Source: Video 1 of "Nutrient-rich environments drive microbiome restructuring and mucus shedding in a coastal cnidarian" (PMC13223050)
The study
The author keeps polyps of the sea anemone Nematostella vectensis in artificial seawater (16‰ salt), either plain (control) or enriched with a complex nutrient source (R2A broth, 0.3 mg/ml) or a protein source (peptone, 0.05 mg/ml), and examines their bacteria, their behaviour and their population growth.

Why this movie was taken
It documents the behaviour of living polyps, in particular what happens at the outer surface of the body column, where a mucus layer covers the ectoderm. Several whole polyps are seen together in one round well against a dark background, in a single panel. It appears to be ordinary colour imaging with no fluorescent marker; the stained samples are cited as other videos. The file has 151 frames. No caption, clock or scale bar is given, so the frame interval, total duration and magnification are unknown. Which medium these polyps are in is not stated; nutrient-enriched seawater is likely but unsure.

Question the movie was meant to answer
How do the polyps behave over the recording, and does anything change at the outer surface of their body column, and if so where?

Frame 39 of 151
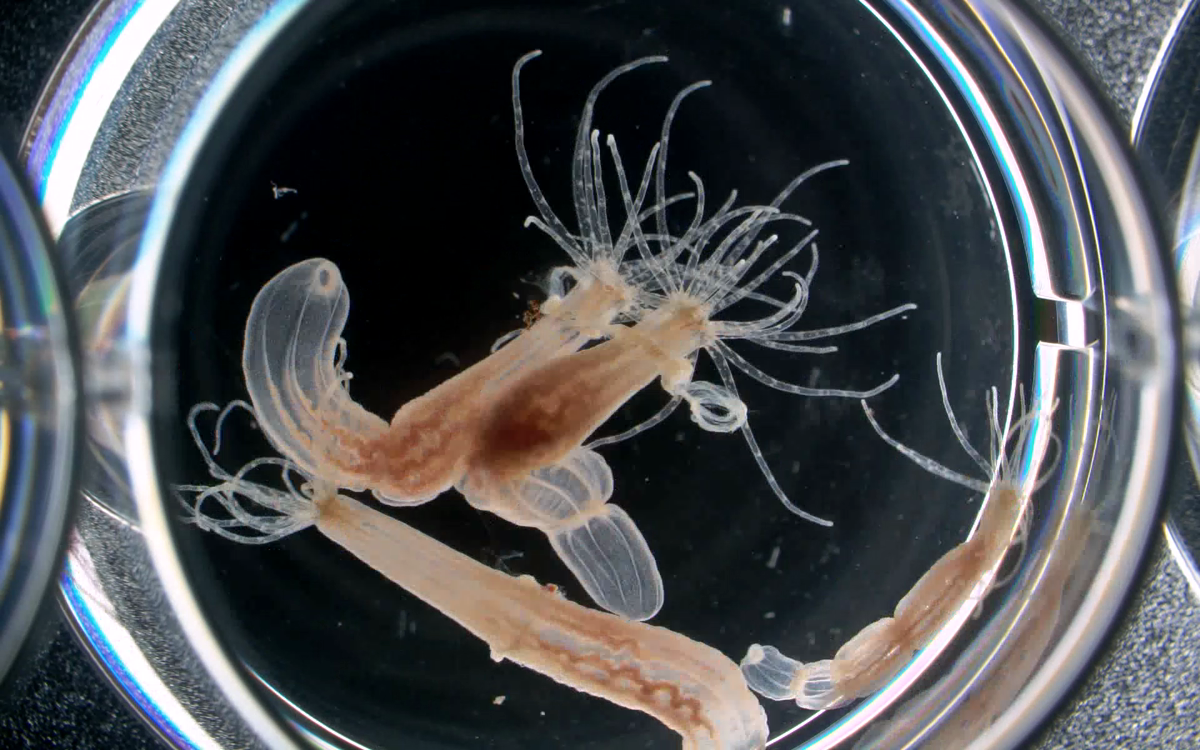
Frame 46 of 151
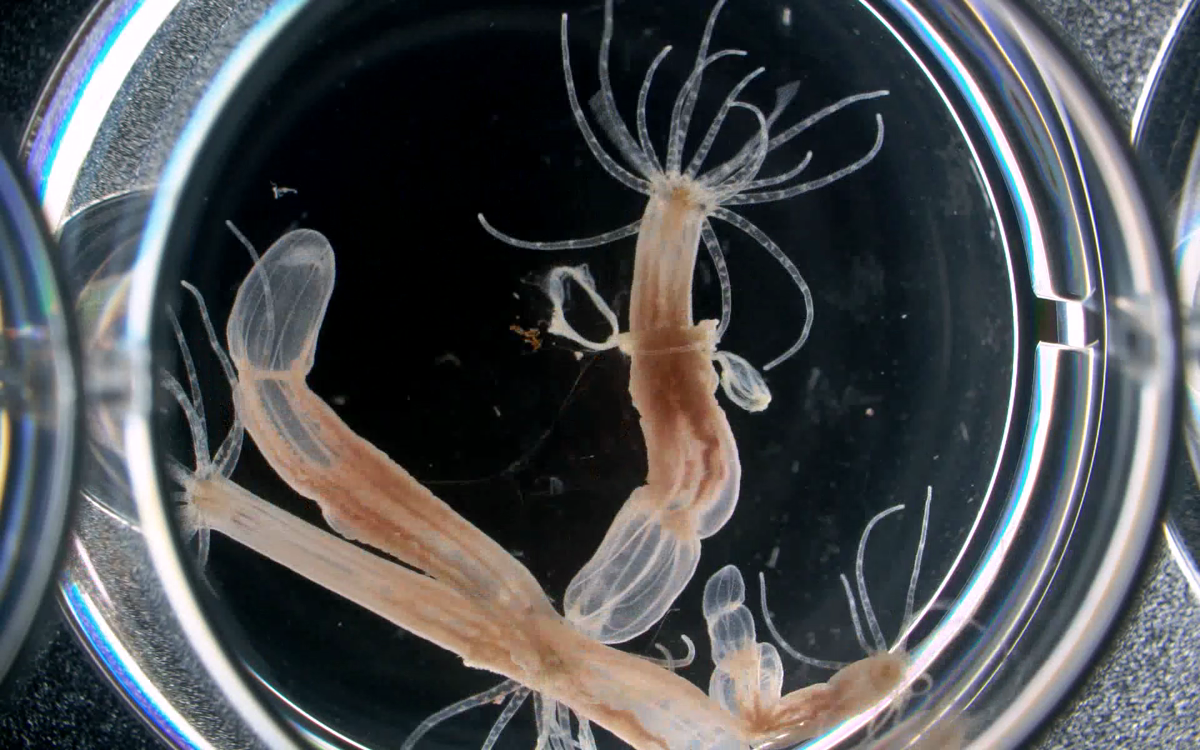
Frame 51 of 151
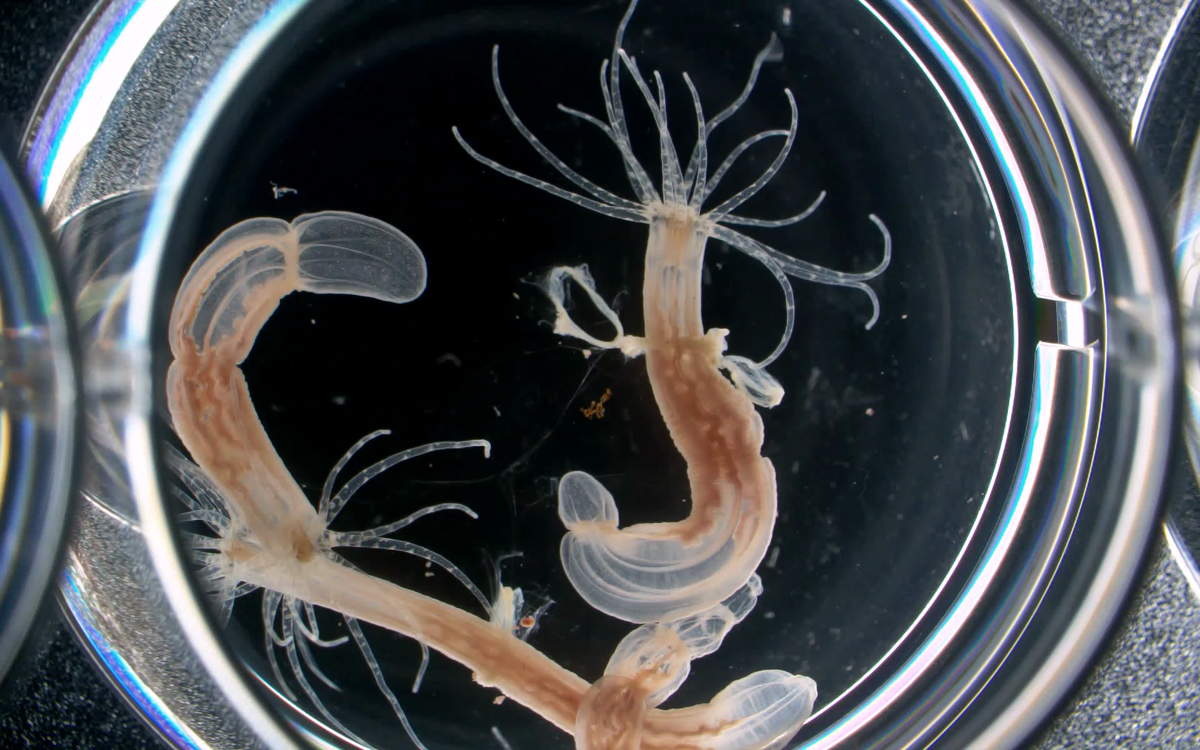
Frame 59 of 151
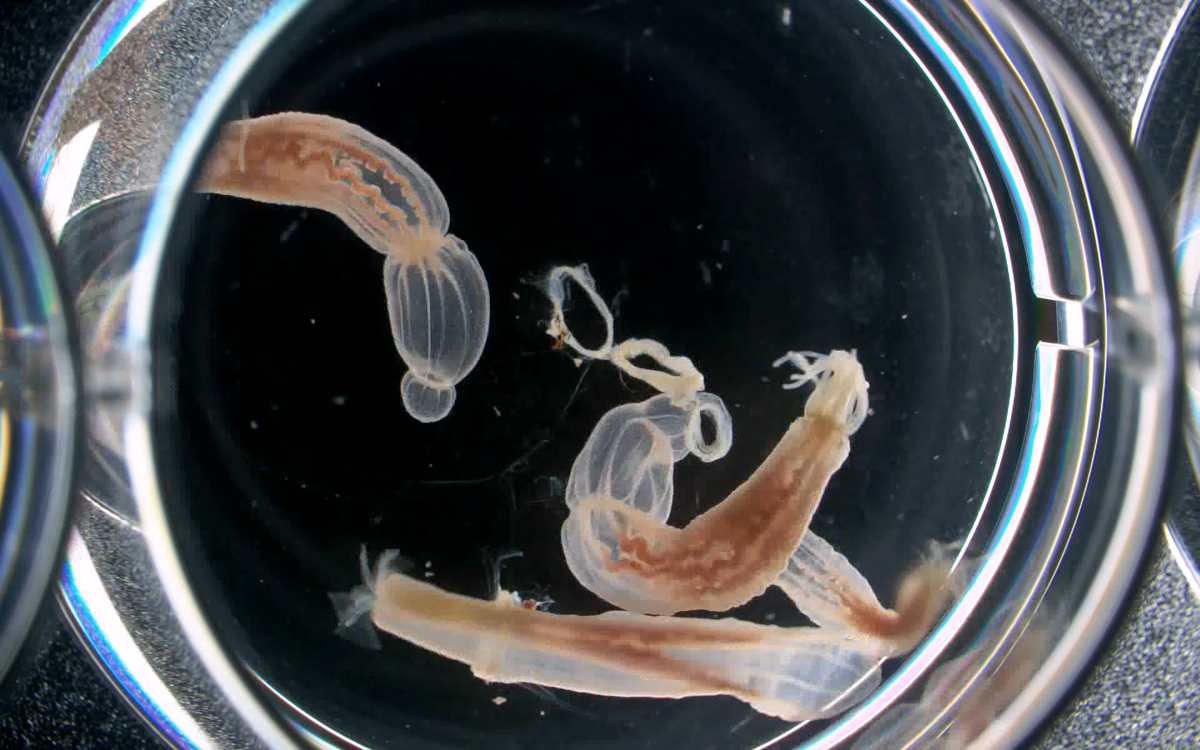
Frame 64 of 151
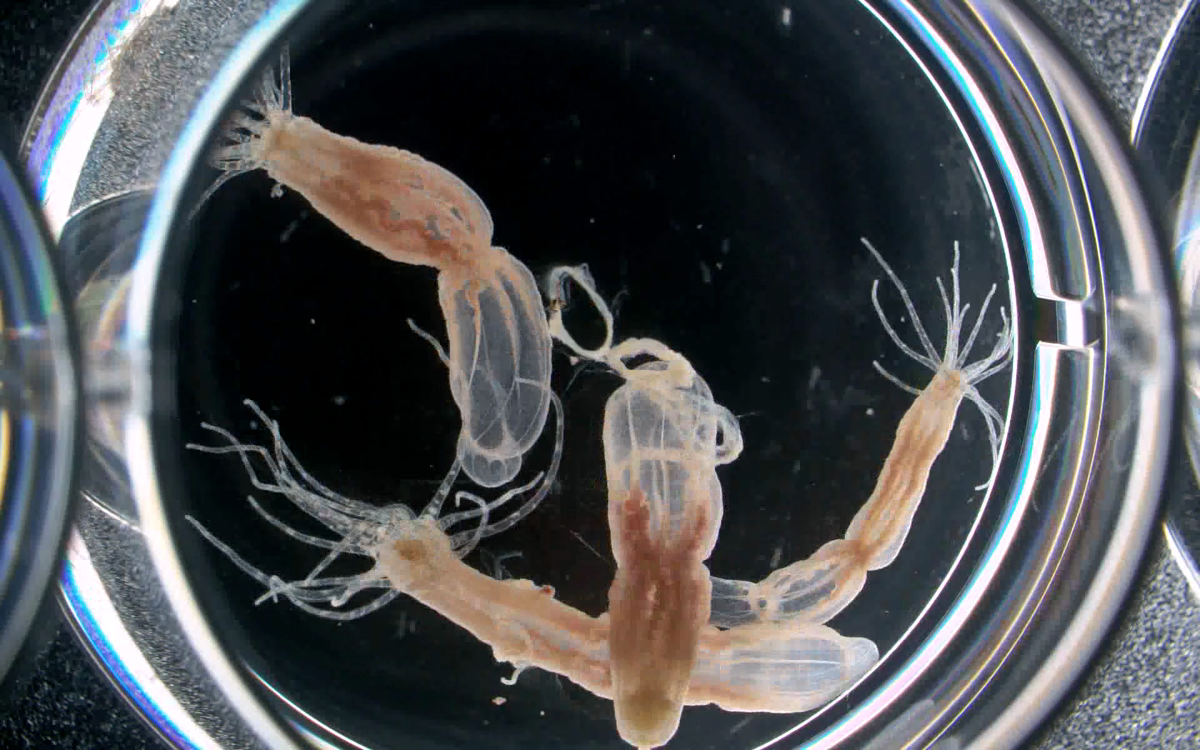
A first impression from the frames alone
Collars come off headward when the crown bunches and backs out of the cuff. Seen: the edge polyp's neck is ringed by a cuff at 69, its crown draws back to the cuff, and an empty closed ring remains at 72. The largest polyp has a cuff around its column through 56 and an empty loop at 59 with its tentacles bunched. The neighbour leaves a loop by 46 and the small polyp probably a coil by 39. Established: longitudinal mesentery muscles retract the crown. Inference: the ordinary withdrawal reflex doubles as the release step, so a closed collar can leave whole without tearing. The background gives no shedding mechanism.

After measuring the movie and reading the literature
Anemones slip out of parked mucus rings
In five of six ring sheddings seen in three films, the anemone left its mucus ring head end first, but in the sixth it drew its foot out through the ring with its tentacles spread, so pulling in the head is a usual way out and not a requirement.

The sea anemone Nematostella gathers its outer mucus into a belt and leaves it behind as a ring. Is the crown's withdrawal the step that frees it? As a rule, no: the decisive test, an exit over the foot with the tentacles spread, came out against it in one of six events. Tests of cause (blocking contraction, faster film, controls) could not be run.

The observation itself holds. Four collars are left behind in the main movie. In the edge polyp the cuff rings the neck under spread tentacles at 69, bunched tentacles are threaded through the ring at 70, and the closed ring is empty at 71. The neighbour does the same at 44-46. The largest polyp leaves between 58 and 59 and is bunched just after. The small polyp leaves between 35 and 36, unseen. In Video 2 a stained ring sits round a column at 193-195, tentacle tips are in it at 196, and it is empty at 198. So five of six exits are oral, one of them inferred, and bunching inside the ring is seen in three of six.

Withdrawal was not enough by itself: the edge polyp shortened sharply at 50 and 59 and kept a cuff that sat farther down its column.

In Video 3 a single polyp draws its foot through the ring between 681 and about 741, and a hollow ring lies off the foot at 861 and 891. Its tentacles are spread in 16 of 16 sampled frames.

What mostly moves is the body. The edge polyp's cuff stays within about 30 pixels while its crown base travels about 375 (by eye), and the neighbour's loop holds to about 3. In Video 3 the side loop joined to the ring holds to 1 pixel beside a fixed speck, though the ring's node moves up to about 25. Against this, the largest polyp's collar is dragged about 50 pixels as it leaves, and the Video 2 ring shifts about 30 while worn, where camera drift is not excluded. "Nearly held, late on" is the widest wording the counts allow. What holds the ring is untested, as is whether bunching drives the exit or results from squeezing through.

The source paper reports rolling, a ring and shedding "at the oral end". None of its three figures plots the movement, and the table is bacterial; Figure S1's pictures could not be opened. What is left as new is small: how the body leaves the ring, and one foot exit in a stained, possibly handled animal.

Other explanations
(a) First reader: the withdrawal reflex is the release step. For: bunching during or just after 4 of 6 exits. Against: 2 of 2 strong shortenings in the edge polyp did not release the cuff; 1 of 6 exits was over the foot with tentacles spread. As a rule about 0.08; as the usual oral route about 0.6.
(b) The layer is rolled or carried headward until it drops off (the paper's wording). For: plausible for gathering the cuff, which I did not test. Against: edge and neighbour rings hold nearly still during exit, and Video 3 goes the other way. About 0.2 for the release step.
(c) The ring splits and reseals. Against: edge ring continuous at 70-71 with tentacles inside; Video 2 ring stays one piece. Not excluded for the largest, small and Video 3 rings between frames. About 0.07.
(d) Crowding: other polyps or joined collars pull the ring off. For: three main-movie collars are joined in a chain. Against: Video 3 shows a single polyp; its ring is however joined to debris. About 0.2 as contributor.
(e) Bunching is a passive result of squeezing through the ring. Not separable at this frame rate; about 0.35.
(f) Staining or handling caused the foot exit in Video 3. Cannot be tested; about 0.25.

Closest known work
Nearest opened: PMC13223050, the source paper. Same: rings form and are shed at the oral end; it calls the behaviour previously undescribed. Left as new: how the body leaves the ring, that withdrawal alone does not free it, and one foot exit.
PMC8060496 (opened by keyword): surface of Aiptasia, Hydra and Nematostella and the mucus layer; no ring shedding in the passages read.
Abstracts only, not opened: PMC10396340 and PMC5698334, Hydra contractions and surface microbes, no mucus ring; PMC9473484, sponges moving and shedding mucus by 'sneezing', no collar.
Coral mucus ageing papers cited by the source paper were not opened.

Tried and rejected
Red-spot colour tracking of the edge ring: too few pixels. Patch tracking of worn cuffs under tissue: low or wandering matches. Coil matches from 59 on (NCC 0.42-0.77, many near the search limit) are not used. Video 2 dish-speck check failed (NCC 0.14-0.51 outside 182-190), so drift there is not excluded. Video 3 threshold centroid is coarse (saturation; field shift between 641 and 651); replaced by patch tracking from 661, where the speck match at 881 shifts by 7 px with the side loop, a whole-field shift. Frame differences show no clear cut or frozen frames in the main movie. Crown positions were read by eye. The tangled large polyp at Video 2 frames 276-302 was not counted. Searches for release of mucus rings found only the source paper; older anemone natural history is outside the reach of that search. Figure S1 pictures could not be opened.

